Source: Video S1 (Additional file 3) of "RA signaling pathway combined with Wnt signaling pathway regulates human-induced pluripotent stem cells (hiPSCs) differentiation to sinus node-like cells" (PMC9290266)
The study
The authors differentiate human induced pluripotent stem cells (line U1, urothelium-derived) into heart muscle cells in a dish, and test how retinoic acid (RA, days 5-9) and the Wnt activator CHIR99021 (CHIR, 3 µmol/L, days 5-7), alone or together, affect the cells formed.

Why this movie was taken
It is the control of four movies, one per treatment group, used to compare cell beating. "CHIR = 0" means no CHIR on days 5-7 and no RA; like all groups, these cells had the basic protocol (CHIR for the first 48 h, later the Wnt inhibitor IWR-1). Filmed on day 20. One panel, apparently transmitted light without fluorescent markers, showing a round microscope field on black. No clock, scale bar or label; frame interval, playback speed and magnification are not stated. The cell line is presumed to be U1; the caption does not name it.

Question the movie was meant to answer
Do the cells in this culture contract spontaneously, and if so where, how often and how regularly?

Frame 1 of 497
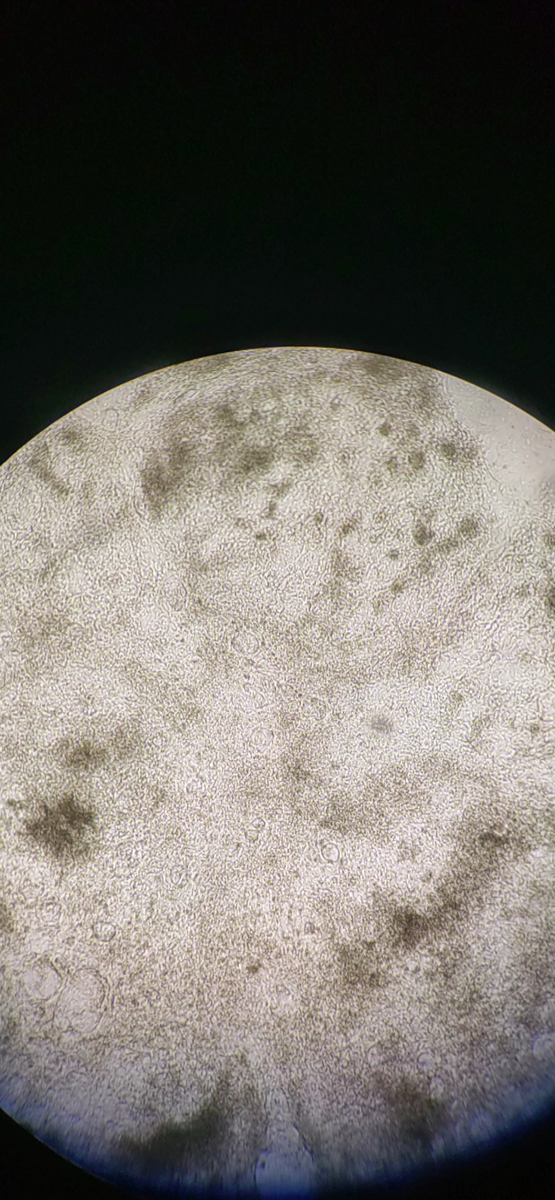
By day 20, these human iPSC-derived cells (presumably line U1) have formed a dense, almost continuous sheet, bare only at one edge of the field and in a narrow cleft at its lower margin. The cells pack so tightly that single outlines are hard to follow. Without fluorescence, contrast comes from thickness and refraction, so the dark patches and the oblique ridge in the close-up are probably places where cells have piled up or condensed, perhaps with some dead material. The clear, round-rimmed structures may be fluid-filled blisters or cysts. None of this identifies a cell type.

In this kind of protocol, early CHIR activates Wnt signalling and pushes pluripotent cells toward mesoderm, and later Wnt inhibition by IWR-1 steers them toward heart muscle. Such young cardiomyocytes usually beat without a nerve: pacemaker currents and calcium cycling trigger action potentials, calcium entry releases more calcium from internal stores, and the sarcomeres shorten. Gap junctions pass the excitation on, so connected cells contract in a coordinated way and tug on non-muscle neighbours.

This control, without RA or the second CHIR pulse, sets the baseline for beating. A single frame cannot show contraction; repeated, reversible displacement of the ridges or sheet, distinct from whole-field drift, would reveal it.

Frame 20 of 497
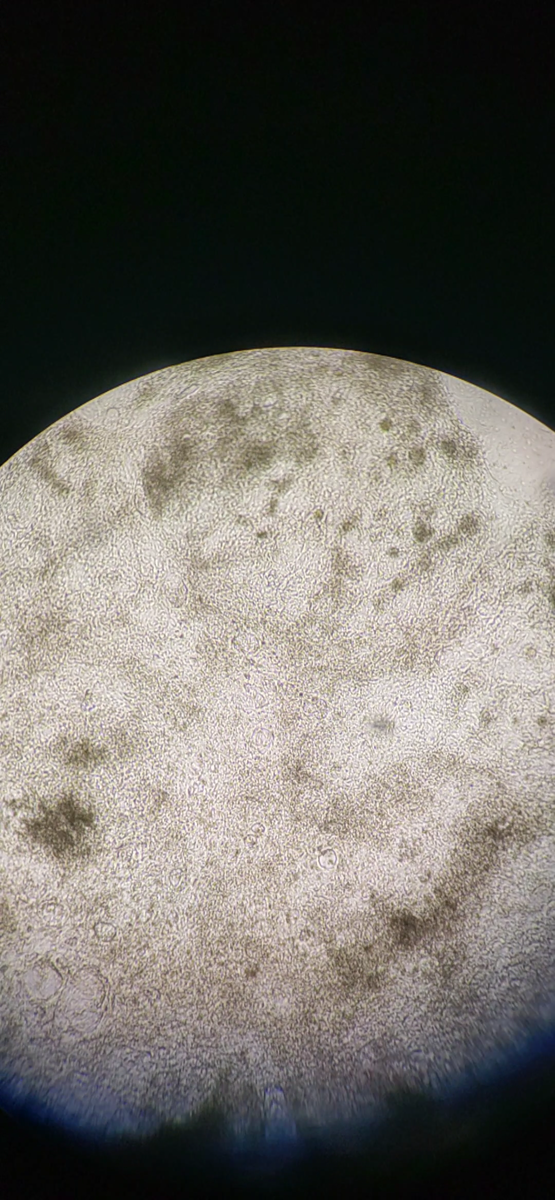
The sheet contracts across much of the field, and different parts move in turn. At frame 1 the ridge is already shortened, its outer tip pulled toward the dense knot. By frame 4 the tip has sprung outward, slightly past where it later settles. The lower clumps of the dense upper region jump away from the ridge in the same step, and its higher clumps, near the bare edge, follow only by about frame 11, with as large a swing as the ridge. The bare dish and the paired blisters stay still, so this is not drift.

This order suggests that shortening passed from the ridge toward the bare edge. As calcium falls in the ridge its cross-bridges would detach, while newly shortening cells beyond it pull its tip outward, so the outward step is probably release plus a pull from neighbours. Timing is coarse because many of these first frames are repeats.

From about frame 12 the cells beside the cleft at the lower margin bunch together, and by frame 20 the round-rimmed blister is being drawn that way, probably the start of another contraction. One cycle is not yet complete, so rate and regularity cannot be judged.

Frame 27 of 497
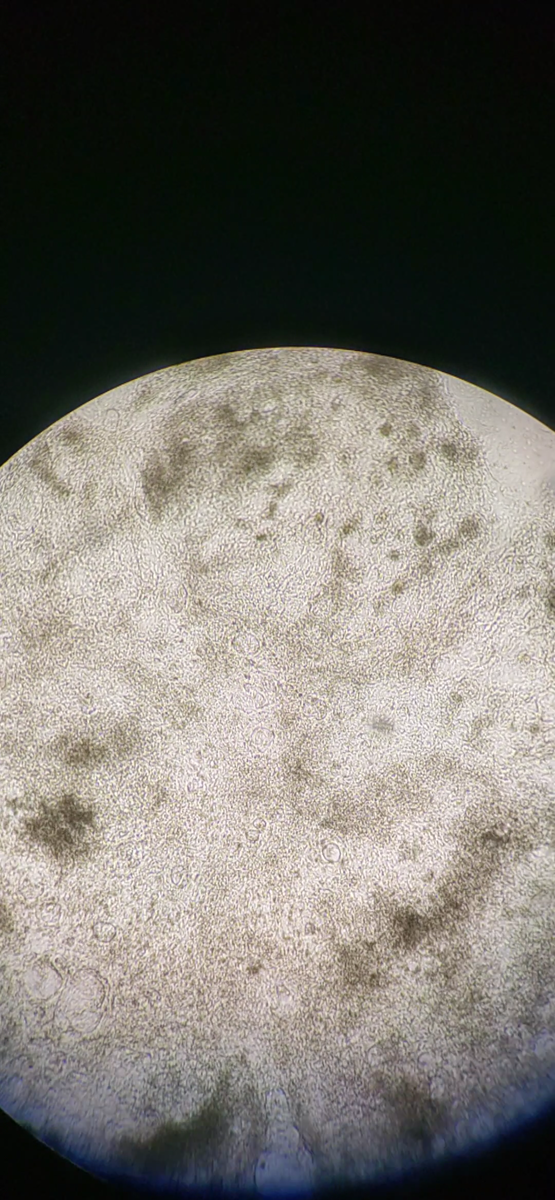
A contraction now reaches the ridge after passing through the cells between it and the lower margin. The round-rimmed blister is drawn toward the lower margin until frame 21, then swings back up toward the ridge. The ridge's outer tip starts toward its knot around frame 22 and is pulled in furthest at frame 26, when the ridge is about 8% shorter; at 27 it is just easing out. The small clumps of the upper region are drawn toward the ridge meanwhile. The knot moves too, by about a third as much as the tip, but the large dark clump only slightly and the bare dish not at all.

Each part is thus pulled toward the shortening zone as it approaches and the other way once it has passed, as expected if excitation travels through coupled cardiomyocytes and each group shortens when its calcium rises. The blister and clumps need not be muscle; adhesion and matrix could carry the force to them.

The order suggests that the ridge is not where the beat starts. Its source is probably nearer the lower margin or beyond it.

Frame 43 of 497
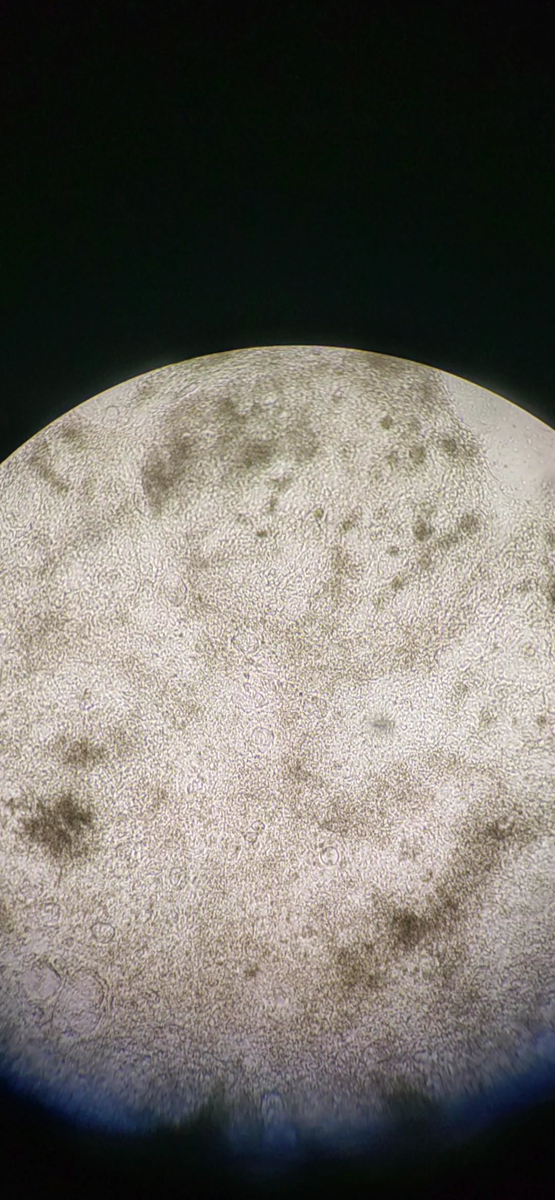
The contraction leaves the ridge and moves on through the upper region. The ridge's outer tip springs out within about five frames, passes its resting length by frame 31, then creeps back to rest by 43. The upper region's lower clumps are pulled toward the ridge until about frame 30 and then swing away from it; its higher clumps, near the bare edge, do the same later and are furthest away at about frame 39, settling only partly by 43. This completes one pull and recovery at the ridge, so a beat now explains the motion better than passive sliding or a focus effect.

The slight overstretch suggests that the tip is not merely recoiling: cells just beyond it are shortening and pull on it as it relaxes. In other iPSC-cardiomyocyte sheets on rigid plastic, cells are likewise thought to be stretched by stronger neighbours (PMC9299844). Calcium uptake by SERCA and export by the sodium-calcium exchanger would let the ridge's own cross-bridges detach.

The ridge's still phase would be diastole there, although the cells toward the bare edge are contracting during part of it. The large dark clump and paired blisters hardly move.

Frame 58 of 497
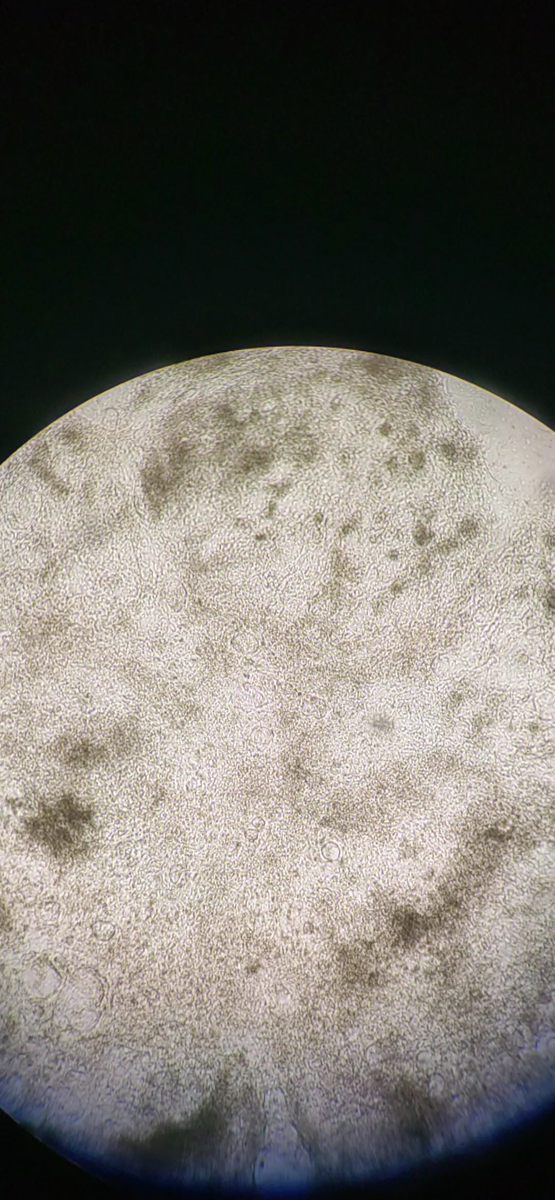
A second contraction crosses the lower sheet and the ridge late in this interval. Cells beside the cleft at the lower margin bunch together first, from about frame 43, and the round-rimmed blister is drawn that way by frame 51. The ridge's outer tip then closes on its knot, furthest at frame 56, and is already springing out at 58. By then the blister has swung back up toward the ridge and the upper region's small clumps are being drawn toward it. The order repeats that of the previous beat, which strengthens the case for a travelling contraction over a single tug.

The pull is 30 frames after the one at frame 26 and just as strong. The ridge's quiet phase was therefore followed by renewed activation, probably when pacemaker cells reached threshold and excitation spread through gap junctions from the lower margin or from outside the view. Two measured pulls, plus the one under way at frame 1, cannot establish regularity, and beats per minute cannot be given without a time base.

The large dark clump moves only slightly and the paired blisters not measurably; the brightening around them is the illumination shadow retreating.

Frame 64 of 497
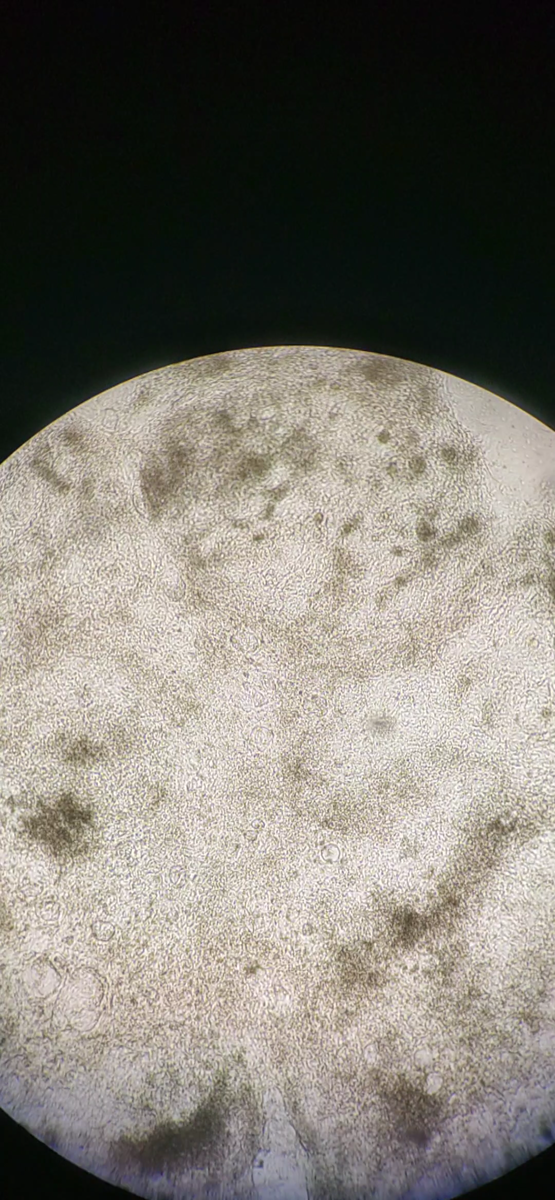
The contraction passes from the ridge into the dense upper region. The ridge's outer tip springs away from its knot and is stretched slightly past its resting length by frame 61. The upper region's lower clumps, drawn toward the ridge until frame 60, then swing away from it, while its higher clumps are still moving toward the ridge at frame 64. Cells of the upper region are therefore being squeezed together just after the ridge lets go, which is what shortening of that region itself would look like.

The round-rimmed blister settles only slightly, and the large dark clump and the bare dish stay put, so this is not drift. Falling calcium and cross-bridge release explain the ridge's lengthening; the active pull of the cells beyond it explains why it overshoots.

The lag of roughly five to eight frames behind the ridge's pull at 56 matches the previous beat. It fits excitation conducted cell to cell, with each part contracting in its turn, and makes it less likely that the ridge is the pacemaker.

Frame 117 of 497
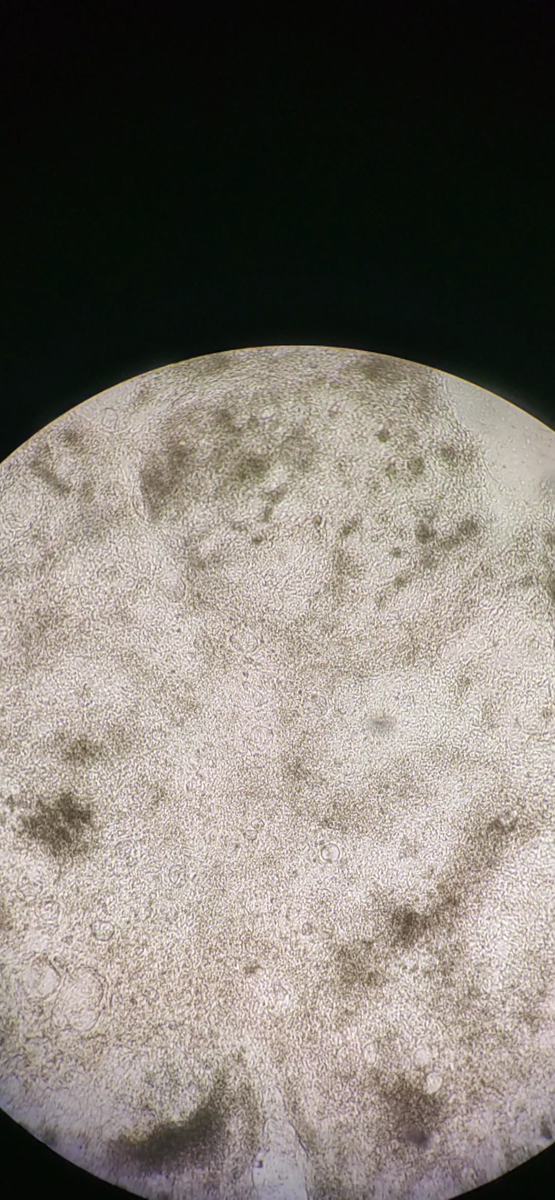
Two full contractions cross the sheet in this interval, each running from the lower margin through the ridge and into the upper region. The ridge is shortest at frames 80 and 110, by about 8% both times; each pull is over within a few frames, with the tip briefly stretched past rest before it settles. At frame 117 the tip is still slightly overstretched while the upper region's higher clumps are drawn toward the ridge, so the second wave is still on its way to the bare edge.

The pulls at 26, 56, 80 and 110 are 30, 24 and 30 frames apart. Because the pulls are equally strong and brief, and the upper region follows with nearly the same lag, the difference is in when each beat starts. A long interval may be alternating with a short one; candidates are a pacemaker group that fires in pairs, or conduction that recovers incompletely after the short interval. The movie shows only the timing.

Between waves the ridge regains nearly the same shape, which fits shortening against elastic cells and matrix without lasting remodelling.

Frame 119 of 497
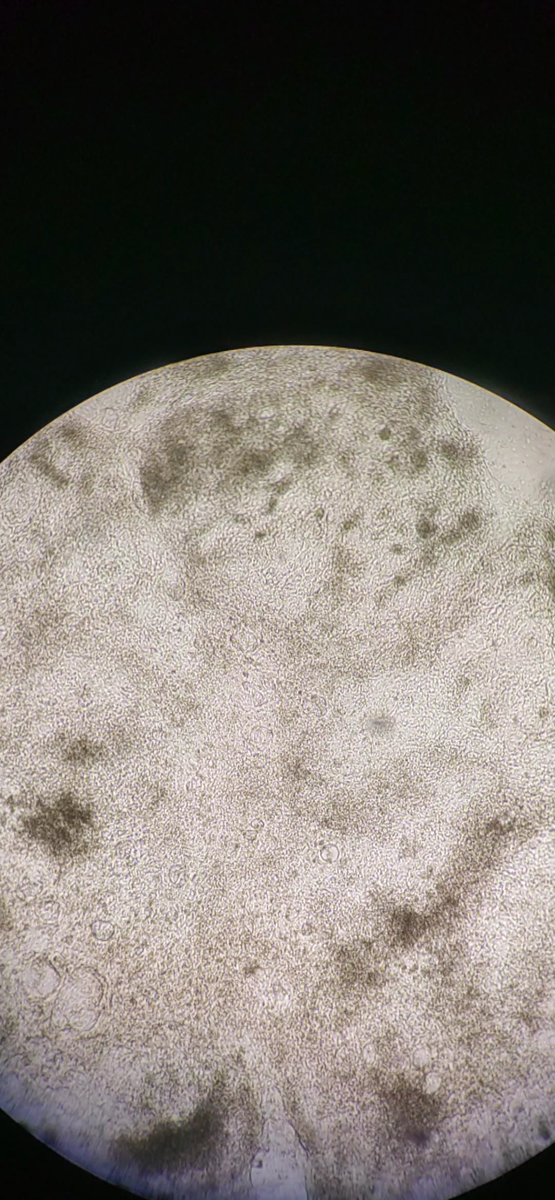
The dense upper region is contracting in its turn, seven to nine frames after the ridge's pull at frame 110. In two frames the clumps in its middle swing away from the ridge. The higher ones, until now drawn toward the ridge, begin to swing away as well, and the lowest have already done so. Behind them, the ridge eases back from its slight overstretch. The large dark clump and paired blisters hold their places, so this is not dish drift.

The clumps reverse one after another along the line from the ridge to the bare edge. This probably marks the front of a contraction passing through: cells are first pulled back toward tissue that is already shortening, then dragged forward as the cells ahead shorten. Recoil alone would let them return to rest, but here the lower and middle clumps travel beyond it, so shortening of the upper region itself is the better reading.

The lag is then mainly a conduction delay, with calcium released later in cells farther along. Slower mechanics may add to it, and only calcium or voltage signals could separate the two.

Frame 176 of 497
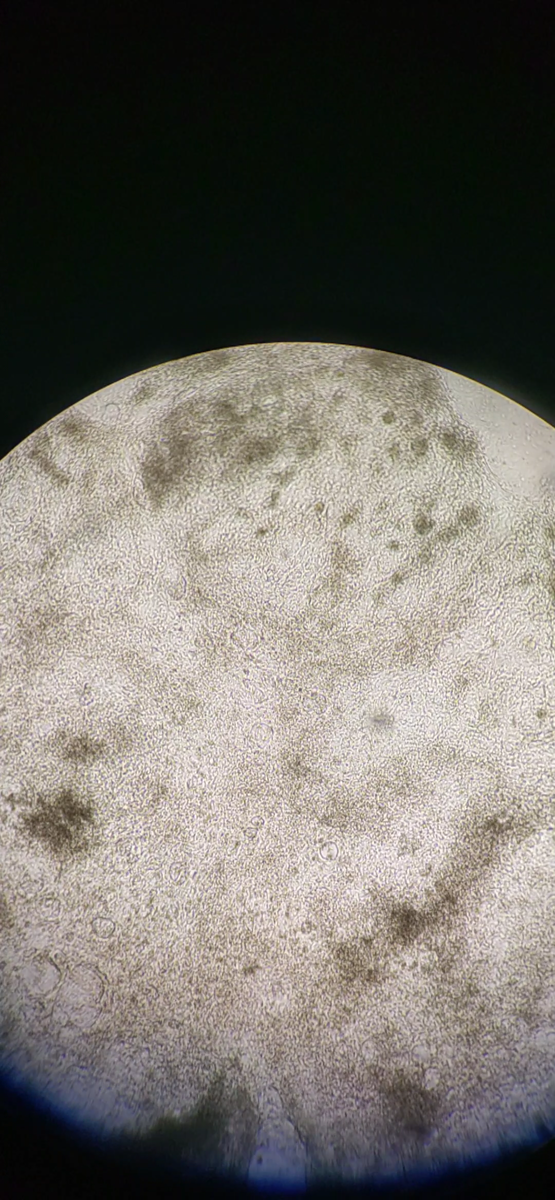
Two more contractions cross the sheet, and the second is just reaching the bare edge at frame 176. The ridge shortens fully at frames 134 and 164, 24 and then 30 frames after the preceding pulls, so the long and short intervals keep alternating. Each time the lower sheet moves before the ridge and the upper region after it.

At frame 176, twelve frames after the ridge's pull, the highest clumps of the upper region are displaced farthest from the ridge, the middle ones less and the lower ones least. The region is therefore stretched, where at 119 it was squeezed. The two positions belong to different moments of the same repeated sequence: the shortening zone lay in the middle of this region then and now lies beyond it, among the cells bordering the bare edge, which pull the others after them.

The ridge has nearly returned to rest by then, while cells at the far side are still active, so crossing the visible sheet takes a large part of the cycle. The large dark clump stays nearly in place and the paired blisters do not move measurably; the darkening below them is illumination.

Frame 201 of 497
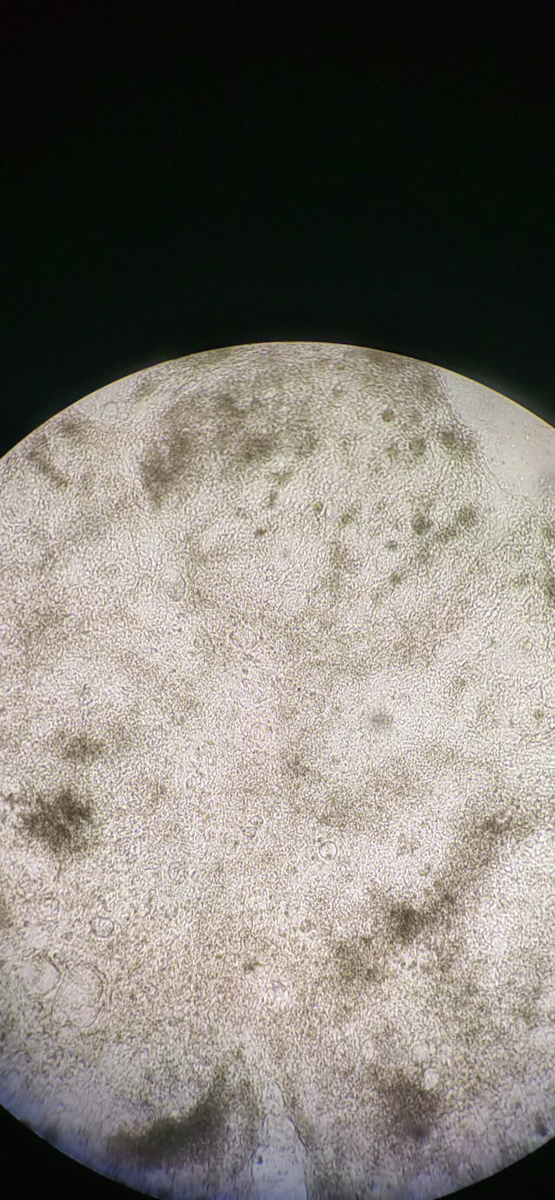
One more contraction crosses the sheet, pulling the ridge in furthest at frame 187. Near frame 193 the ridge has already been released and slightly overstretched, while the higher clumps of the upper region are displaced toward the ridge; this is the same wave arriving there about six frames later. By frame 201 those clumps have swung to the far side of rest, as the last cells before the bare edge shorten.

The sheet looks almost the same at 176 and 201 because both frames fall twelve to fourteen frames after a pull of the ridge. This repeatability, and the return of the ridge to its resting length, argue against lasting rearrangement.

The pull comes about 24 frames after the one at 164, the short interval that follows a long one in the alternating pattern. The same source is probably driving every beat, but it does not fire at equal intervals.

The paired blisters stay still, and the large dark clump shifts only slightly. Cells there are probably non-contractile, poorly coupled or too firmly anchored to follow the pull; the retreating shadow only makes them look brighter.

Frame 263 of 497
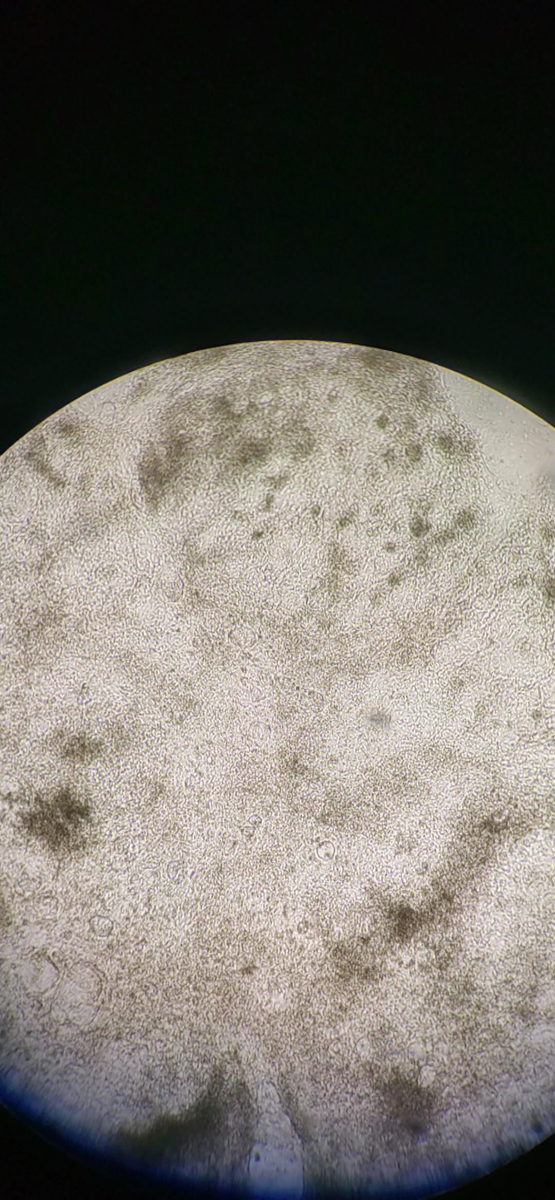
Two contractions cross the sheet and a third is starting at its lower margin by the end of the interval. The ridge is pulled in furthest at frames 217 and 242, 30 and then 24 frames after the preceding pulls, and its tip is out again by 253. At 263 the ridge and upper region are near rest, but the small dark speck between the ridge and the paired blisters is drawn strongly toward the lower margin, where cells beside the cleft are bunching together.

The upper clumps lie closer to the ridge than at 201 only because they were then displaced toward the bare edge and have since settled back. They need not be under new tension.

The early movement of the lower sheet, with the rest of the field still quiet, shows that the beat enters this field beside the cleft. Pacemaker-like cardiomyocytes may lie there or just outside the view, with gap junctions carrying excitation onward. Two more intervals keep the long-short alternation, so the rhythm is patterned rather than random. The paired blisters show no pull of their own; the darkening below them is illumination.

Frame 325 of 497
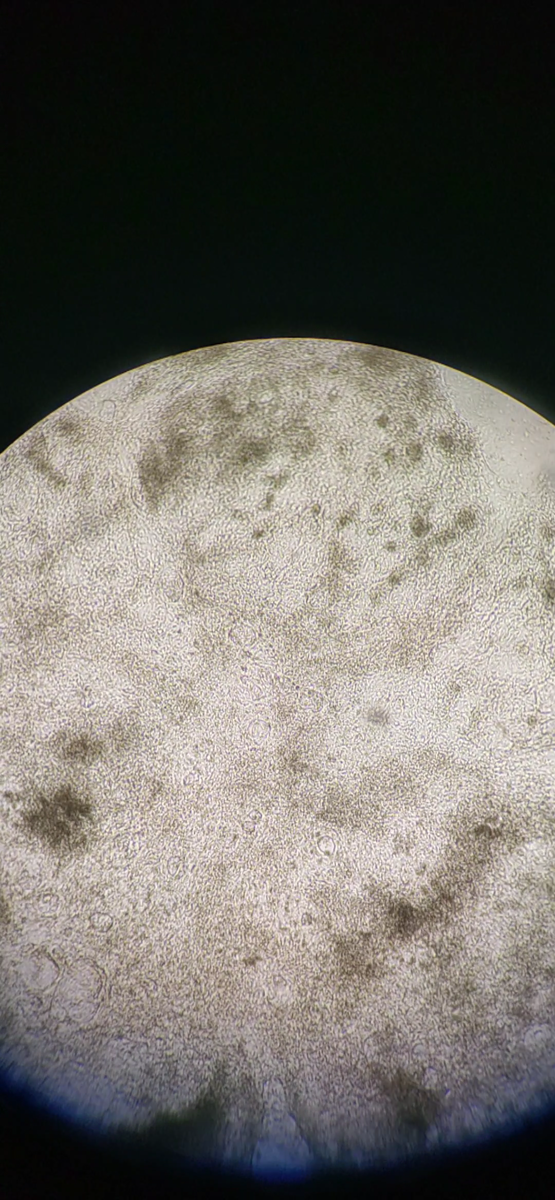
Three contractions cross the sheet and the last is at its peak in the ridge when the interval ends. The ridge's outer tip is drawn in furthest at frames 271, 295 and 325, where it looks darker and more compact, probably from bunching. These pulls come about 29, 24 and 29 frames after the ones before them, so the alternation of long and short intervals continues, perhaps narrowing slightly.

The small dark speck between the paired blisters and the ridge shows the order of events. About eight frames before each ridge pull it is drawn toward the lower margin, and it has swung back toward the ridge by the time the ridge is shortest. The speck need not be muscle; it is pulled first by the cells shortening beside the cleft and then by those nearer the ridge.

At frame 325 the upper clumps are being drawn toward the ridge but have not yet made their own excursion. The large dark clump follows only slightly and the paired blisters do not, so the pull dies out across that part of the sheet through adhesion to the dish, poor coupling or a lack of muscle.

